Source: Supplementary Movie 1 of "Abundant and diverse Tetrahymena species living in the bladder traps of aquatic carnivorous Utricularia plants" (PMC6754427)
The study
The authors collect Utricularia, aquatic carnivorous plants that capture and digest small organisms in bladder traps, from sites in Taiwan. They examine the traps for ciliates (single-celled organisms that swim with cilia), grow any they can isolate, and identify them by sequencing the mitochondrial COX1 gene. They also sample pond water with baited artificial traps.

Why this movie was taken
It belongs to the first examination of wild plants, in which two Utricularia species were collected from a small abandoned irrigation pond in Taipei. It shows a bladder trap of Utricularia aurea. The image is a single greyscale panel that looks like transmitted light; the exact microscope mode is not stated. No stain or fluorescent marker is mentioned for this movie, so grey levels do not report a particular molecule. The focal plane is not stated and appears to differ between the first and last frames. The red scale bar is 50 µm. No clock is visible in the frames supplied, and the frame interval is not given.

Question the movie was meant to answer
What can be seen inside the bladder trap of a wild-collected plant, and does anything there move on its own?

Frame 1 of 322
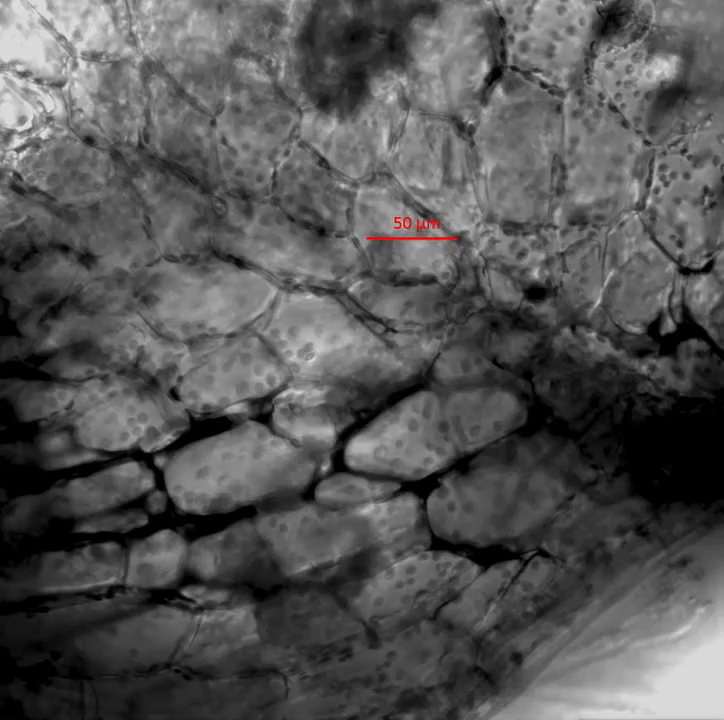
A Utricularia bladder is a suction trap: a hollow, water-filled chamber whose thin wall is known from other work to be mostly two cell layers thick. Glands pump water out so that the flexible wall stores elastic energy. When prey touches the trigger hairs, the door buckles open and water rushes in within milliseconds, carrying small organisms along. Inner-wall glands then secrete enzymes and take up nutrients, yet bacteria, algae and protists can persist in the lumen. The movie asks whether anything inside this wild-collected trap moves under its own power.

Here the plant's own tissue dominates the view. Large polygonal to elongated cells fit together along their walls, and each carries scattered discs about 5 µm across, the size expected of chloroplasts, so the wall is probably photosynthetic as well as a pump. Near the trap's edge, the cells separate around black channels, probably gas-filled intercellular spaces that scatter light away. The opaque masses could be trapped debris, prey remains or thicker tissue. No ciliate can be identified at this focus, and a single still cannot show motility; inhabitants may lie deeper, in the lumen behind this wall. The cells look intact, but the frame cannot tell whether the trap is set or has fired.

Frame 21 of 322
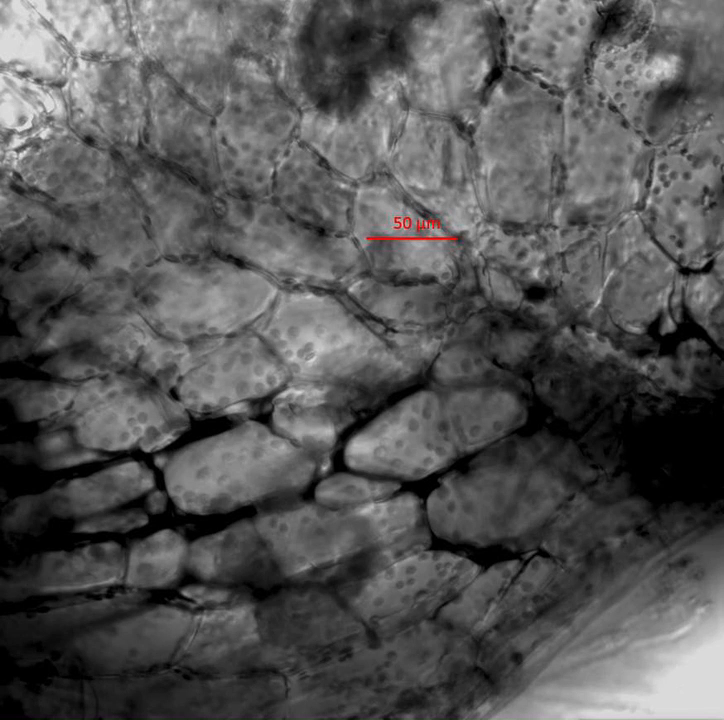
The trap wall shows no change over this interval, but its stillness is not yet tested: the movie repeats one exposure here, so neither slow pumping nor a brief shift of the wall could register. A firing trap would be expected to displace its walls as stored elastic energy is released. Nothing shows that, and nothing here could rule out smaller movements.

The chloroplast-like discs keep the same arrangement, many of them along the edges of the cells. That arrangement is what plastids held in a thin layer of cytoplasm around a large central vacuole would give. Whether the cytoplasm streams cannot be judged until a fresh exposure arrives, and unmoving discs here do not mean the cells are dead. The opaque masses could still be debris, prey remains or thick tissue. No self-propelled inhabitant can be identified, and this wall-focused view says little about the lumen behind it.

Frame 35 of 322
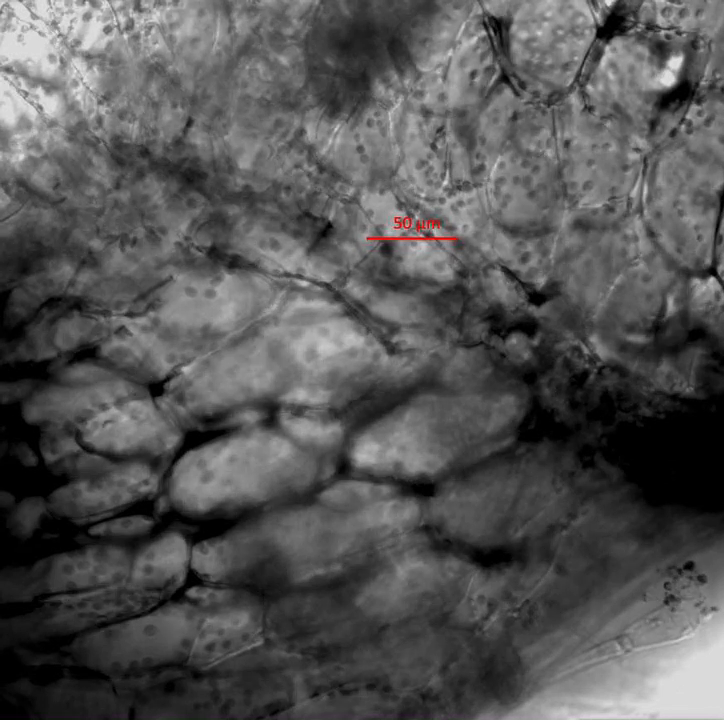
The trap tissue now shows its depth: the focal plane shifts in a few steps, so cell outlines and chloroplast-like discs replace one another without the plant having to move. Several large cells that looked almost empty now show many discs, while the elongated cells beside the gas channels look smoother as theirs blur. This fits chloroplasts held in a thin layer of cytoplasm around a large central vacuole, though some discs may belong to an overlapping cell layer. In the central elongated cell, discs that stay recognisable keep their positions from one exposure to the next. This is the first useful sign that fast streaming is not carrying them, although the time between exposures is unknown.

Cells overlapping at several depths suggest this region may be thicker than the typical two-layered wall, perhaps near the stalk or door. At the trap's margin, a cluster of dark granules and a pale, cross-walled filament come into focus. They could be plastids and a plant hair, or attached algae. The granules hold together and do not swim, so self-propelled life remains undetected.

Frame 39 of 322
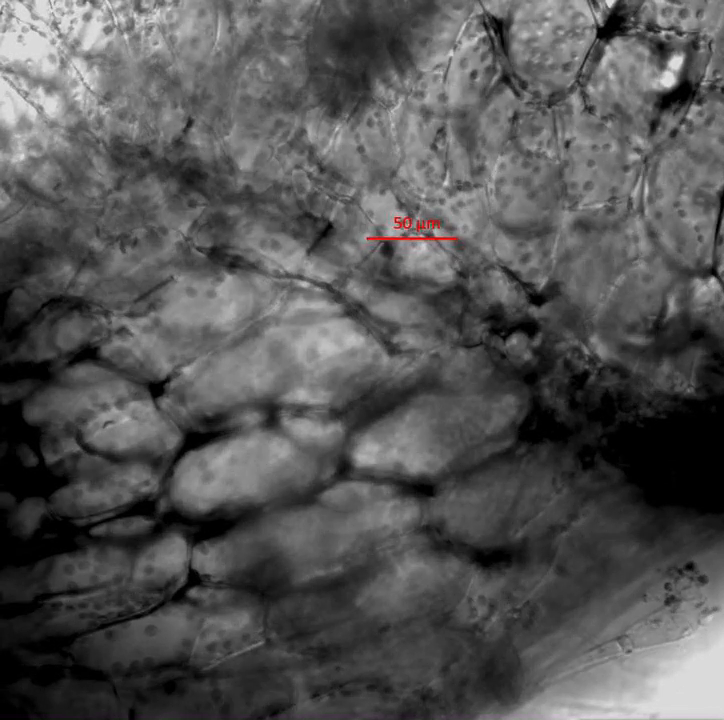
The trap tissue stays at rest over these few frames. Its cells keep their outlines and junctions, and the chloroplast-like discs in the large central cell fade without changing position, as a further small shift of focus would make them do. The paired discs in the cell above also keep their spacing, so there is still no sign of rapid streaming.

The channels between cells stay black while the discs lose contrast, which suggests they extend through some depth. That supports gas-filled spaces, though trapped opaque material could look similar. At the trap's margin, more granules become distinct between the dark cluster and the cross-walled filament. Because the cluster keeps its place and the rest of the tissue is refocusing too, these granules were probably already there, not newly arrived. Nothing swims, and with the focus still in plant tissue, the lumen's inhabitants remain untested.

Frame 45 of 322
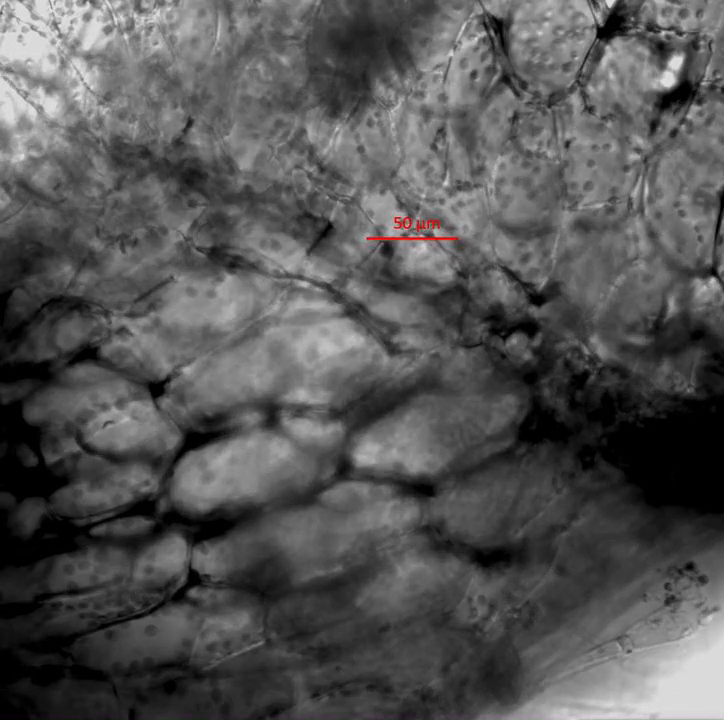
The trap tissue shows no change over these frames, and none could show: the movie repeats one exposure, so this steady view does not test for streaming, Brownian jiggling or swimming. The evidence on streaming is still the earlier refocusing steps, through which recognisable discs kept their places.

The anatomy can be read, though. The dark channels remain between elongated cells whose discs are now mostly out of focus, as spaces running through some depth of tissue would. At the trap's margin, the granules lie clustered beside the wide end of the cross-walled filament, and were grouped in the same way at the previous depths. Loose particles of that size would tend to drift apart between exposures, so they are probably attached, embedded in mucilage or enclosed in cells. The lumen behind this tissue is still not clearly in view.

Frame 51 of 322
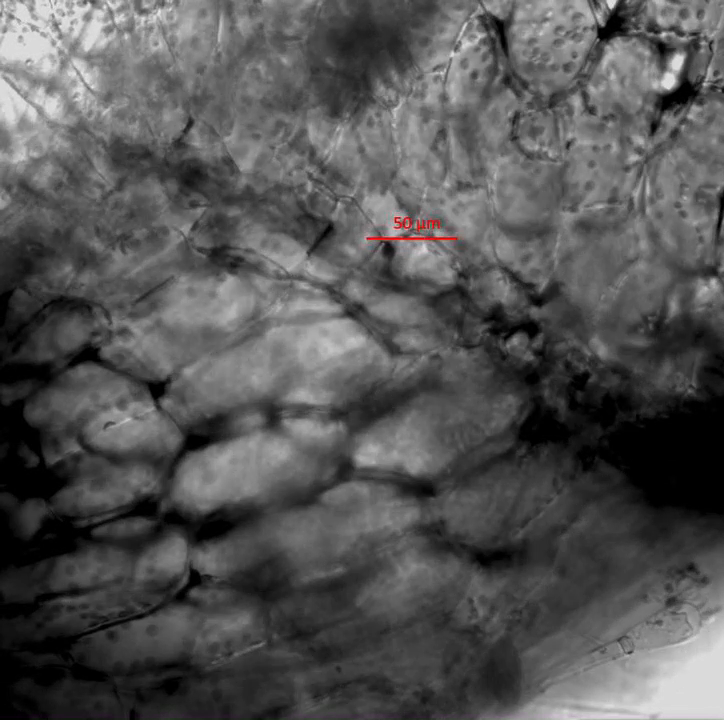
The trap's cells stay in place through one quick focus step that brings another depth into sight; the same exposure is then repeated, so only the step itself says anything about movement. In the polygonal tissue, a rounded cell about 25 µm across now shows dark granules lining its edge. It may be a small wall cell with plastids pressed against its side walls, or a gland seen end-on. Plastids lining a wall fit a plant cell better than a ciliate, but its stillness has not been tested yet.

At the margin, the filament resolves into a long, slender base, a short cross-walled segment and a wider, rounded end. That favours a plant hair over an attached alga. In other Utricularia work, trap glands have a basal cell, a short pedestal cell that acts as a barrier and a secretory terminal part (PMC10778831), though this hair's function cannot be read here. The granule cluster blurs as the hair sharpens, so most granules lie at another depth, probably stuck on or beside the hair rather than inside it. No swimmer is seen.

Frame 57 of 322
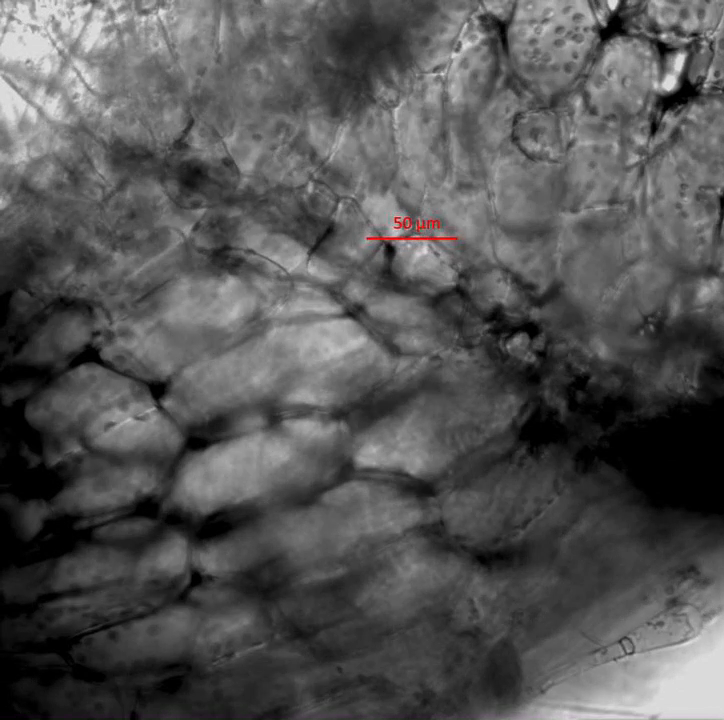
The trap tissue stays in place through a single focus step at the start of this interval, so what changes is which layer is visible. The small rounded cell in the polygonal tissue gains a sharper, nearly closed outline with granules along its inner edge. It has the same place and orientation as at the previous depth, supporting a fixed plant cell, perhaps a gland seen end-on, over a ciliate. In the large cell above it, the chloroplast-like discs sharpen without rearranging, so there is still no visible streaming.

Among the nearby cells, a dark star-shaped structure roughly 15 µm across becomes clearer. It may be a small gas space where several cells meet, or part of a branched gland; known Utricularia quadrifids have four arms, but no such arms can be counted here. On the marginal hair, the short middle segment stands out more darkly as the granules beside it blur, again placing them at different depths. No organism is seen swimming.

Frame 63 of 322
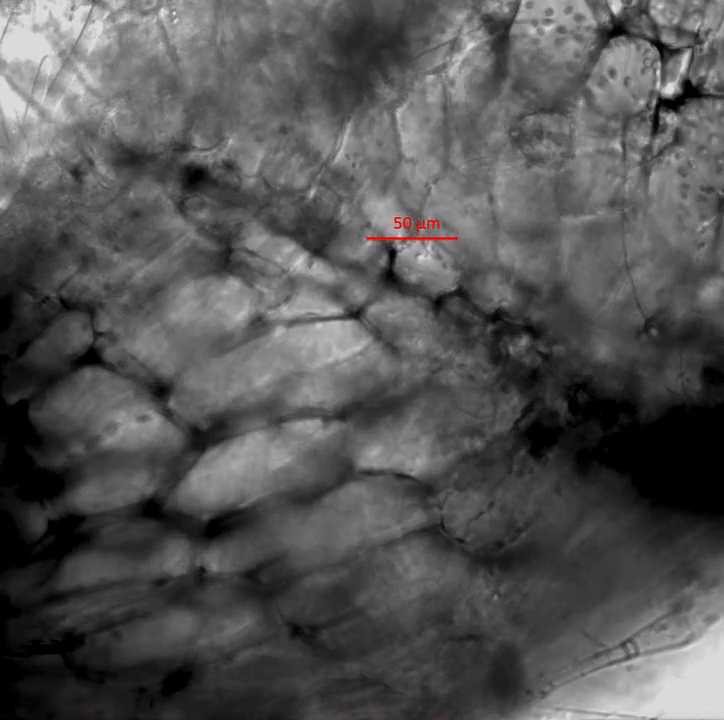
The trap tissue keeps its cell positions through two quick changes of depth, one at the start of this interval and one at its end, so the newly visible features are anatomy rather than growth or movement. In the polygonal tissue, a fine dark line about 60 µm long now runs from an existing cell boundary to the star-shaped structure. It is probably a cell wall seen edge-on, which favours a small space where cells meet over a branched gland, although a gland arm or attached filament cannot be excluded.

In a cell beside the dark channels, a few chloroplast-like discs stand out in a row, consistent with plastids held in thin cytoplasm along a wall. The marginal hair's long base and short middle segment become clearer as its rounded end softens, supporting a multicellular plant hair. No self-propelled organism is visible.

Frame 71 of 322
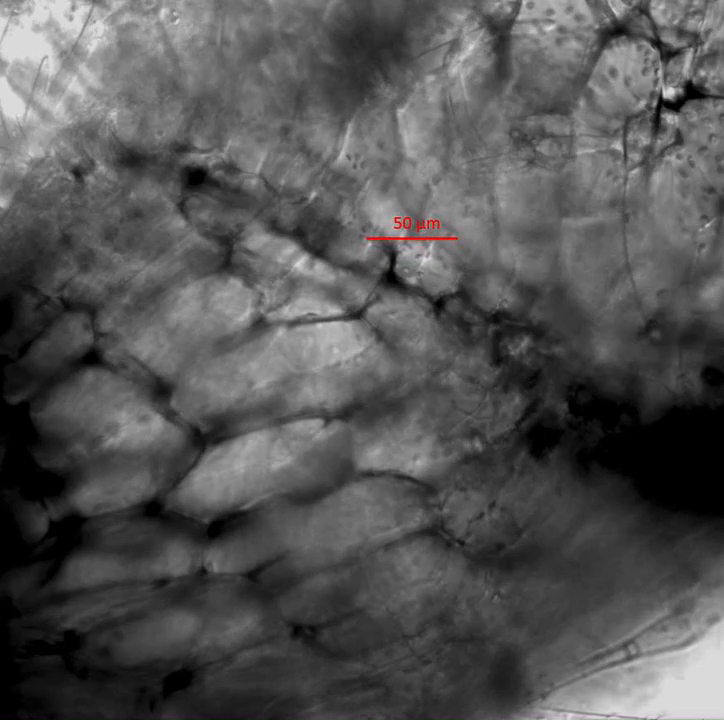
The trap tissue shows nothing new until a single focus step at the end of this interval brings a different layer into view; until then one exposure is repeated, so only that step can be read, and it shows no displacement of the plant. In the elongated cells, the boundaries sharpen into narrow dark seams that widen where several cells meet. Such corners are where intercellular spaces commonly form as plant cells separate, so this supports gas-filled spaces, although the contents remain unproven.

Chloroplast-like discs appear in more of the rounded cell beside the dark channels and in a small cell at the border between the two tissues, while the row of discs in an elongated cell fades. Because these changes arrive together, they probably reflect plastids lying at different depths, not migration. Around the small granule-lined cell, fine lines now cross its blurred outline; they may be overlapping walls or thin filaments, and they do not settle whether it is a gland. No swimmer is visible.

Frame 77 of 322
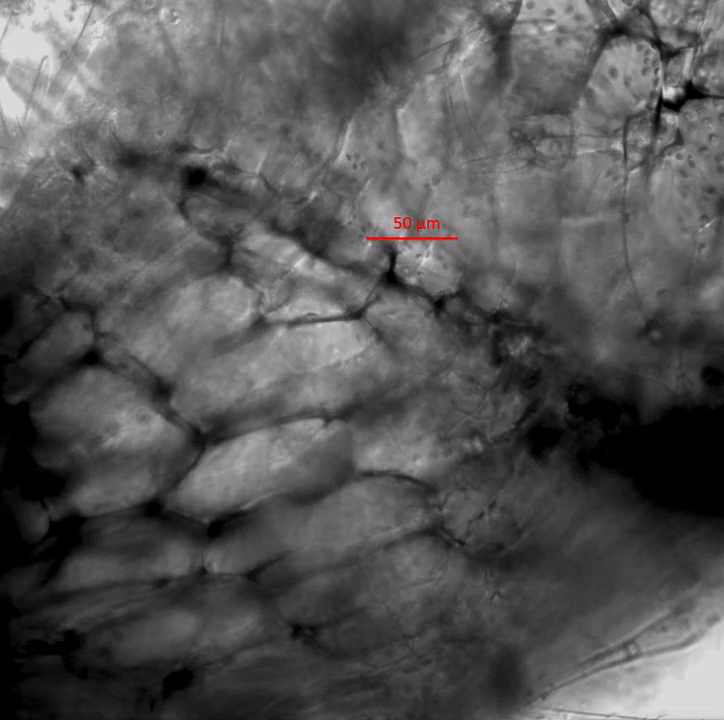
The trap tissue shows no change over these frames because one exposure is repeated, so this newly focused layer has not yet been tested for streaming or swimming. The chloroplast-like discs of the small border cell and of the rounded cell beside the dark channels are simply seen again.

The fine lines around the small granule-lined cell are thin and branch outward past its edge. Overlapping walls, or filaments such as fungal threads growing on a gland, would look like this; the appendages of a swimmer are less likely at this length, but stillness cannot be used as evidence here. No self-propelled organism appears in this layer, which is still mostly plant wall, so the result says little about the lumen.

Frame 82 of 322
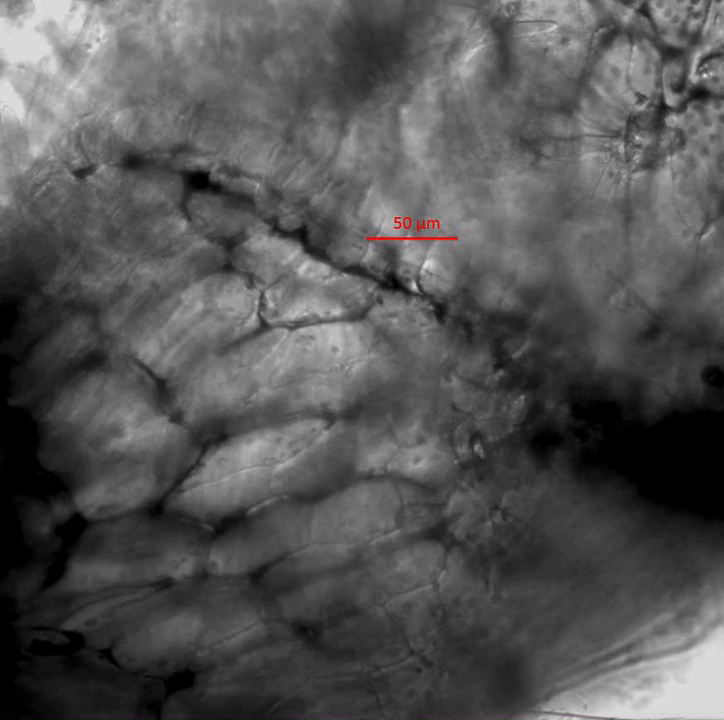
The trap tissue keeps its place through two quick focus steps that reveal a second set of cell boundaries, evidence that the wall is layered here. A fine line now crosses the length of one elongated cell while that cell's own outline stays put, and similar lines cross its neighbours. They are probably the walls of cells at another depth, though a cytoplasmic strand could look similar in any single cell. Discs along the elongated cell's edge, and densely packed discs in the polygonal cells beside the star-shaped structure, sharpen without rearranging.

Close to that structure, fine lines now radiate from a dark, granular centre. There seem to be more than the four arms of a quadrifid gland, so attached filaments or bristles of trapped prey are possible, and my earlier preference for an edge-on wall nearby is weaker. The lines come into view with the refocusing, and two exposures at different depths cannot show whether they beat, so this is not evidence of a living inhabitant.

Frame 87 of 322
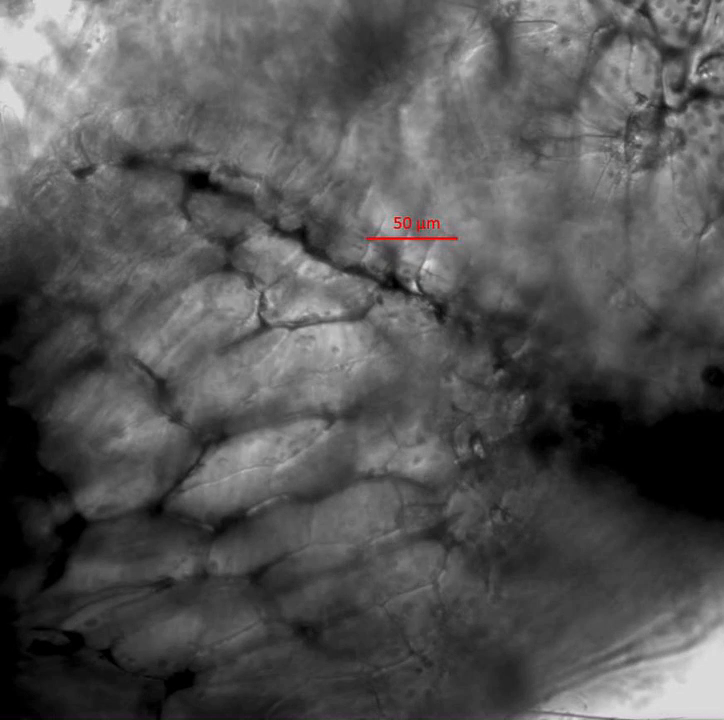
The trap shows no change over these frames because one exposure is repeated, so the fine lines radiating from the granular centre cannot yet be tested for movement; only their form can be read. Some reach about 40 µm, whereas the cilia of Tetrahymena, a common freshwater ciliate, average about 6 µm (PMC6682161), so length alone argues against a ciliate's coat. Inert bristles, attached filaments or gland arms remain possible.

A smaller cluster of radiating lines lies at the end of the elongated cells beside the opaque mass. Two such clusters could mean a repeated plant structure, such as glands, or similar material lodged in two places; their form does not decide between these. The fine lines crossing the elongated cells and the discs beside them are unchanged, but this says nothing new about streaming or about self-propelled inhabitants.

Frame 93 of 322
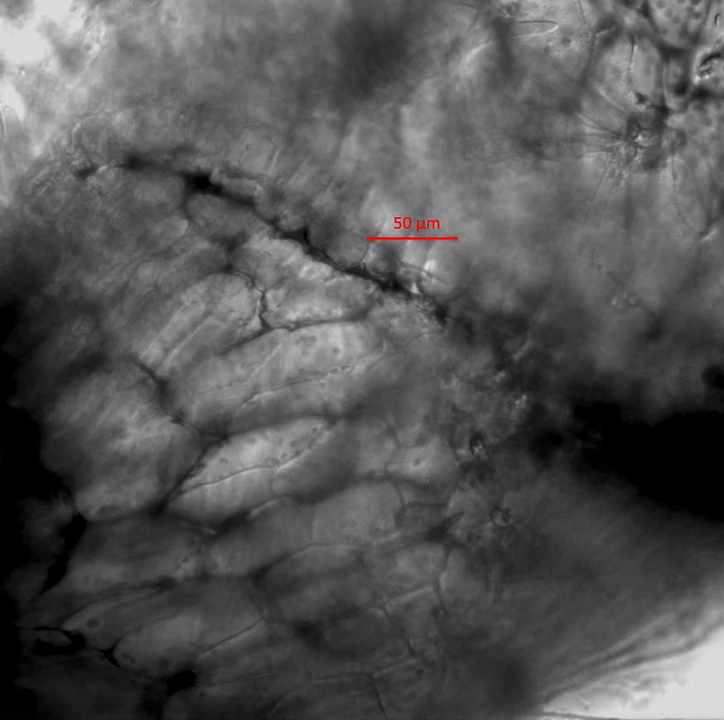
The trap wall's layered construction becomes clearer after a quick focus step early in the interval, and a second exposure at nearly the same depth then allows a real test for movement. In the central elongated cell, the fine crossing line meets a second, curved line at a junction, and longer lines now run through the cell above. Such joined lines suit the walls of another cell layer better than cytoplasmic strands. They and the nearby chloroplast-like discs hold their places between the two exposures.

Within the cell above, a few pale and grey patches change brightness between the same exposures, while the surrounding tissue hardly changes. Something shifting behind the wall and altering the light that reaches it could do this, so it is a first weak hint of movement, although no body can be outlined.

Where the smaller radiating cluster lay beside the opaque mass, a ring about 10 µm across is now distinct. It could be a gland's stalk or head seen end-on, or a trapped cell. The larger cluster's lines stay where they are, so gland arms or inert bristles both remain possible.

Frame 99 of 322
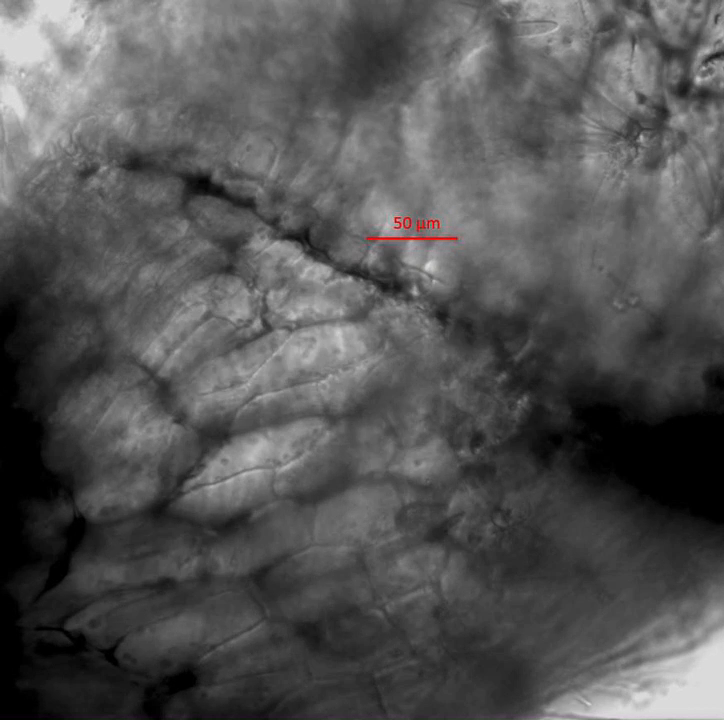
The trap wall keeps its place while the focus passes further into its second cell layer, in one step at the end of the interval. In the cell above the central elongated one, a faint line sharpens into a continuous boundary running roughly alongside the one already visible, and a matching boundary appears in the neighbouring cell. The dark seams of the first layer soften in the same places. Two offset sets of walls trading sharpness is strong support for stacked cells, and it makes cytoplasmic strands an unlikely explanation. The chloroplast-like discs between these lines change contrast without rearranging.

Beside the opaque mass, the 10 µm ring gives way to a dark centre with short radiating lines. A ring and arms at neighbouring depths would fit a stalked gland, though trapped material remains possible. Near the larger fan, an elongated outline about 25 µm long becomes more complete; it could be a gland arm or a lodged algal cell. It keeps its place through the step, so it is not swimming. Pale patches in the cell above change again, but this time the focus changes with them, so they add nothing to the hint of movement.

